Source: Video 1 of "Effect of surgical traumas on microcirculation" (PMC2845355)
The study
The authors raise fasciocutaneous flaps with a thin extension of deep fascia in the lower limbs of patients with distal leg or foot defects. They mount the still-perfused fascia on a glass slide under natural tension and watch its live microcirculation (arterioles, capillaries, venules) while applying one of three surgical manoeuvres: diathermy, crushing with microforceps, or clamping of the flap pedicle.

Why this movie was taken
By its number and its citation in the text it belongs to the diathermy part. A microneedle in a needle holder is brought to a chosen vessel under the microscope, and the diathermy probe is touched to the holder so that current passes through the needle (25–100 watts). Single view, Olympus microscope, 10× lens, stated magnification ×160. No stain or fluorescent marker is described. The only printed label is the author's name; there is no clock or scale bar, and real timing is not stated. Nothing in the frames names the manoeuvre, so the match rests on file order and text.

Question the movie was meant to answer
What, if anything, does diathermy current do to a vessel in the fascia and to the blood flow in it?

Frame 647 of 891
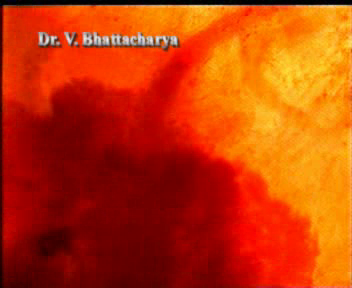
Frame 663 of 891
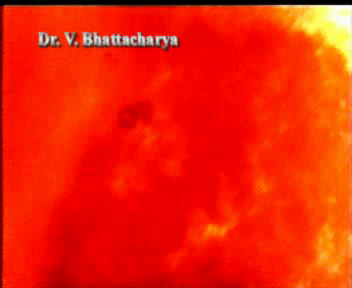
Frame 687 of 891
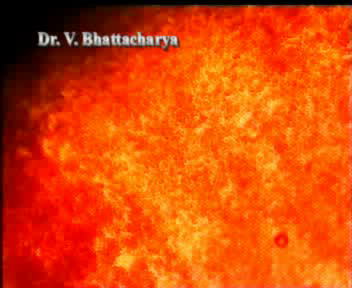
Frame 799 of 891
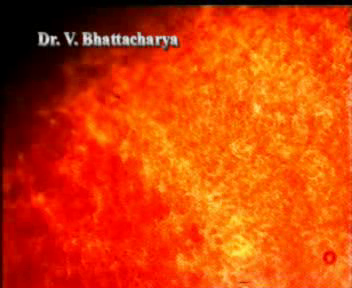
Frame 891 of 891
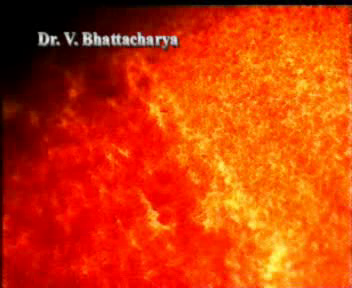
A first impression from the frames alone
A persistent cell-poor seam runs along the margin of the moving dense blood, where flow is fastest. The contact sheets show a pale, ragged strip between the dense zone and the granular zone throughout. It becomes a nearly continuous oblique band by frames 840-891, although both zones keep moving. Notes 19-20 found that grains just beyond the dense margin move faster than the dense zone, and that grains further out slow again. The low-haemoglobin strip therefore roughly coincides with the fast band. It is established that aggregated red cells can move as a plug lubricated by a cell-poor plasma layer. My inference is that extravasated blood here has separated into a cohesive red-cell plug and a plasma-rich channel that carries most of the flow. The notes report the shear but do not explain why the fast band is pale. A thinner fluid layer, a tissue groove, or wash of saline could also produce it.

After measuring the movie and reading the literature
Pale edge of spilled blood is not fastest
In one stream of spilled blood, a pale strip really does border the dense part, but it stays almost fixed to landmarks in the scene and the blood usually moves fastest just beside it in a darker band, so the idea of a plasma channel carrying most of the flow is not supported.

What could not be tested comes first. The film has one colour channel of use, no clock, no scale and one stream of this kind, so neither the red-cell content of the pale strip nor repetition in another event can be checked.

The last segment shows blood spilling over human fascia: a dark dense zone on the left, a granular stream on the right and a pale ragged strip between. The strip is real. It is brighter in green than the dense zone and about 1.4 times brighter than the stream just beyond, though a weaker pale band lies farther out.

The proposal was a red-cell plug beside a plasma-rich channel carrying most of the flow. It named two refuting tests.

First, does the strip travel? A ring and a speck move together, so the stage was panned. The strip shifts 37 pixels per 100 frames in camera coordinates, but 5 against these landmarks. It is nearly fixed. The dense margin crept about 28 pixels toward it around a defocused passage, which explains its later sharpness. A steady stream can have a stationary edge, so this does not exclude a fluid layer.

Second, does speed peak on the palest line? Mostly not. Speed peaks beyond it in 10 of 10 time blocks, and in 15 of 16 place-and-time segments after static pattern was removed; one of 16 peaks on it. The palest line runs at about 80% of maximum. Synthetic films were read to within 5 pixels. Three results are less clear: the last window is a broad plateau and holds the exception, camera-frame profiles gave offsets near zero in some windows, and two-dimensional tracking had wide bootstrap limits.

My reading is ordinary: spilled blood shears past a slower dense layer, and the edge is thin or diluted, or lies over fixed relief. Texture in the strip flows, so it is not only background. The cause of the paleness is inferred, not shown. A modestly cell-poor shear edge remains possible; a plasma channel where flow is fastest is not supported.

A nearly static pool earlier in the film has no pale rim. The source paper prints this view as Figure 3c, labelled as spilling from a larger vessel after crushing, without comment on the strip; all four figures were opened. They also indicate that this file holds crushing material, not the diathermy its number suggests. Nearest known work is uneven cell density skewing flow in microchannels. Little is new beyond one unmeasured example in spilled blood.

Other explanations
1. Red-cell plug lubricated by a plasma channel carrying most flow (first reader). For: dense blood is slower and shear is strong across the pale edge; late profiles partly coincide. Against: ridge speed is 0.79-0.81 of maximum and the peak lies in darker blood. Flow per unit depth was not measurable. As stated about 5%. A weaker version, a modestly cell-poor shear edge without peak flow, about 20%, overlapping with the best explanation.
2. Fixed groove, ridge or background seen through the blood. For: 5 versus 37 px/100 frames. Against: the pale texture flows. Part cause about 40%; sole cause about 15%.
3. Dilution by saline or tissue fluid. Compatible with the data; saline is not mentioned in the paper. About 20%, overlapping with the best explanation.
4. Vignette, lighting or compression. Against: the strip pans with ring and speck. Under 5%.
5. Speed bias from static pattern or bright texture. Against: synthetic controls, lag agreement and static removal. Under 5%.

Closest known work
PMC4065105 (opened, passages; nearest): human blood in a bifurcating microchannel; skewed haematocrit with velocity skewed the opposite way, cell-depleted layers, aggregation effects. Same: velocity is lower where cells are dense. Differs: confined channel with estimated haematocrit; here blood is unconfined and peak speed is not on the palest line. Left as new: only an in vivo, unmeasured-haematocrit example in spilled human blood, n=1.
PMC5355999 (opened, passages): cells and aggregates skewed toward the low-velocity wall of a branch; in vitro.
PMC2845355 (opened, source): prints the view as Figure 3c without measurement.
PMC12758828 and PMC6842957 (abstracts only): core-plasma model; aggregation at low shear raises viscosity.
PMC3401208 could not be opened. Searches for flow in extravasated blood found no close match.

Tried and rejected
First speck track followed flowing grains and was discarded; a seeded blob tracker was checked visually. Camera-frame profiles with row-wise margin distance gave inconsistent offsets, some near zero, and were replaced by scene-registered profiles. Two-dimensional bootstraps were wide, so along-seam kymographs with time blocks, synthetic controls, segment splits and static-pattern removal were used. The 669-683 profile mixes clot and tissue and is not informative. PMC3401206 was a wrong identifier and unrelated.

